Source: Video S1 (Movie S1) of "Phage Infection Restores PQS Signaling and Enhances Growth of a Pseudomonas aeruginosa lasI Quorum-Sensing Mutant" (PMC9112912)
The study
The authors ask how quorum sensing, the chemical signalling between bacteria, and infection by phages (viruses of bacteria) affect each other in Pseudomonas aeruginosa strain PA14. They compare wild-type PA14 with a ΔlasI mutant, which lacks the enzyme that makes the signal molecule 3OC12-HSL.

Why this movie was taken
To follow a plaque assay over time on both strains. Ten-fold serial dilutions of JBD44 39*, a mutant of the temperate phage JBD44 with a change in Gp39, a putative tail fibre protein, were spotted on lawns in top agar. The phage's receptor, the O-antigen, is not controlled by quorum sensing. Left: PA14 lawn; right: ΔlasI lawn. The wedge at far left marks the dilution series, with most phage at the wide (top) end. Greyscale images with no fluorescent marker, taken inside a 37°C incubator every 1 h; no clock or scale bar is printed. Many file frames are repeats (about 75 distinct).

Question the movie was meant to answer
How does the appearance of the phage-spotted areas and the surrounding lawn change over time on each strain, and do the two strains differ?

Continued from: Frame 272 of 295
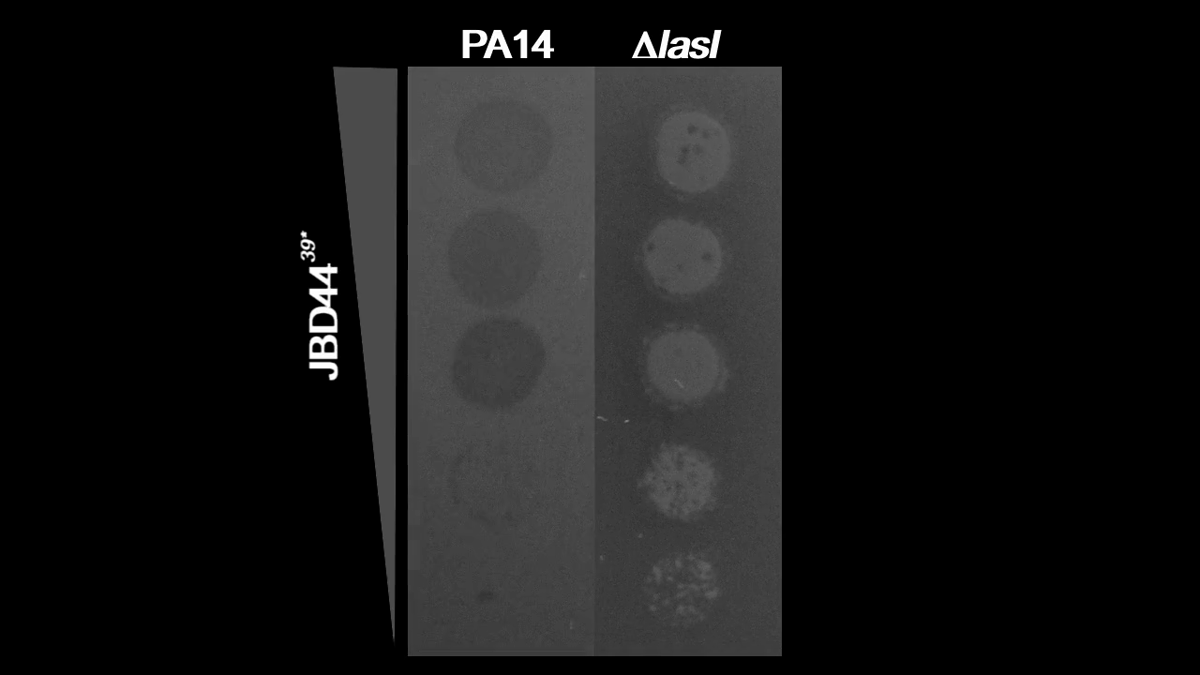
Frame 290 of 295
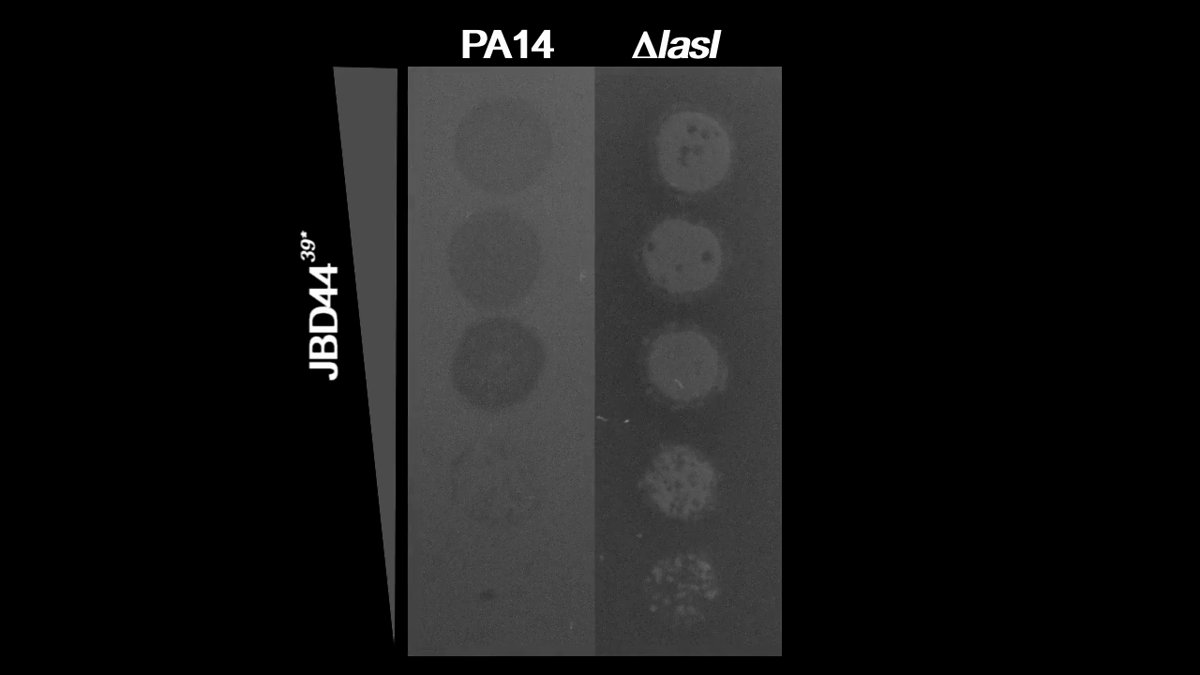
The two strains are settling into opposite end states, with only slow change from about 45 to 48 h. On ΔlasI, survivors still stand out in all five infected areas against a lawn that is darker than PA14's along its whole length. The holes in the top two spots keep the same sites and nearly the same size. If they are phage- or autolysis-driven, that process has mostly stalled, probably for lack of actively growing hosts. The fifth spot's patches continue to shrink and break up, so survivors founded by the fewest phage hold on least well.

On PA14, the two highest-dose spots are now hard to tell from the lawn, but they change very little over these hours. The third is also slightly weaker than at its clearest and keeps the paler centre and darker rim it has had since it formed. The surrounding lawn does not dim, so slow, sparse growth of survivors fits the fading better than loss of the lawn around them. Whether these are lysogens or resistant mutants cannot be seen; unlike on ΔlasI, they never exceed their lawn.

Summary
Phage JBD44 39* attaches to O-antigen, replicates and bursts cells, so infected areas stay or become clear. As a temperate phage it can also leave immune lysogens, and resistant mutants may survive too. At one picture per hour the movie covers about 48 h. On ΔlasI, clearing appeared at about 4 h at high dose, with a third dilution just discernible by 6 h. By 13 h the fourth showed separate plaques, while PA14 lagged by 2 to 5 h, or one to two ten-fold dilutions.

The strains then diverged. From about 13 h, ΔlasI survivors refilled the highest-dose spots; these passed the untreated lawn at about 20 h and clearly exceeded it by 26 h, and the third filled by 32 h. The untreated ΔlasI lawn dimmed meanwhile, most convincingly from about 17 to 37 h, when it fell relative to the survivors. This probably reflects autolysis, so the survivors' advantage may be persistence as much as growth. Later, lawn and survivors dimmed almost together. PA14 kept its lawn and cleared areas, with its top two spots fading slowly toward lawn brightness by 48 h. Small holes persisted within dense ΔlasI spots.

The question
The strains clearly differ. On PA14, phage-exposed areas become clear and stay darker than the lawn, although the top two fade (frames 80, 198 and 290). On ΔlasI, clearing at frame 80 reverses, so that all five infected areas are on average brighter than their lawn by frame 158 and clearly so by frame 198. The untreated ΔlasI lawn looks darker than PA14's around the upper spots at frame 198 and throughout at frame 290.

The movie answers the visible question clearly, except that brightness shifts affecting one half alone limit comparison of lawn density between strains. It does not show whether survivors are lysogens or mutants, or whether the ΔlasI lawn dies by autolysis. It is one assay without replicates or a phage-free drop.

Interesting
First, the weakest ΔlasI infection brightened as a whole disc by about 13 to 14 h, with hardly any preceding clearing, and then broke into patches. Infection may select or protect cells that escape autolysis, perhaps through restored PQS signalling; the paper's supplement reports that other temperate phages enhance growth and restore pyocyanin in ΔlasI. The pattern is clear, the mechanism speculative. Test: spot phage-free lysate as a control, isolate patch cells, check for prophage by PCR, sequence them, measure HHQ and PQS, and repeat in ΔlasI ΔpqsA.

Second, holes arose within dense ΔlasI survivors from about 26 h and stayed at fixed sites. They could be plaques of phage escaping prophage immunity, or local autolysis, which makes small holes in PA14 ΔlasI colonies and is prevented by added 3OC12-HSL (PMC12032407). I am confident they are real, not of their cause. Test: sample holes and neighbouring cells, then plate phage on known lysogens and sequence any that form plaques.

Third, PA14's clearing lagged and its spots later faded in dose order: the top spot from about 20 h, the second soon after, the third only after about 38 h. The top lost roughly 60% of its contrast and the second nearly half. The lag could reflect slower growth or less productive infection; the fading, sparse survivors. Confidence is moderate, given the lighting. Test: measure adsorption, burst size, colony counts and prophage frequency over time, with and without added 3OC12-HSL on ΔlasI.

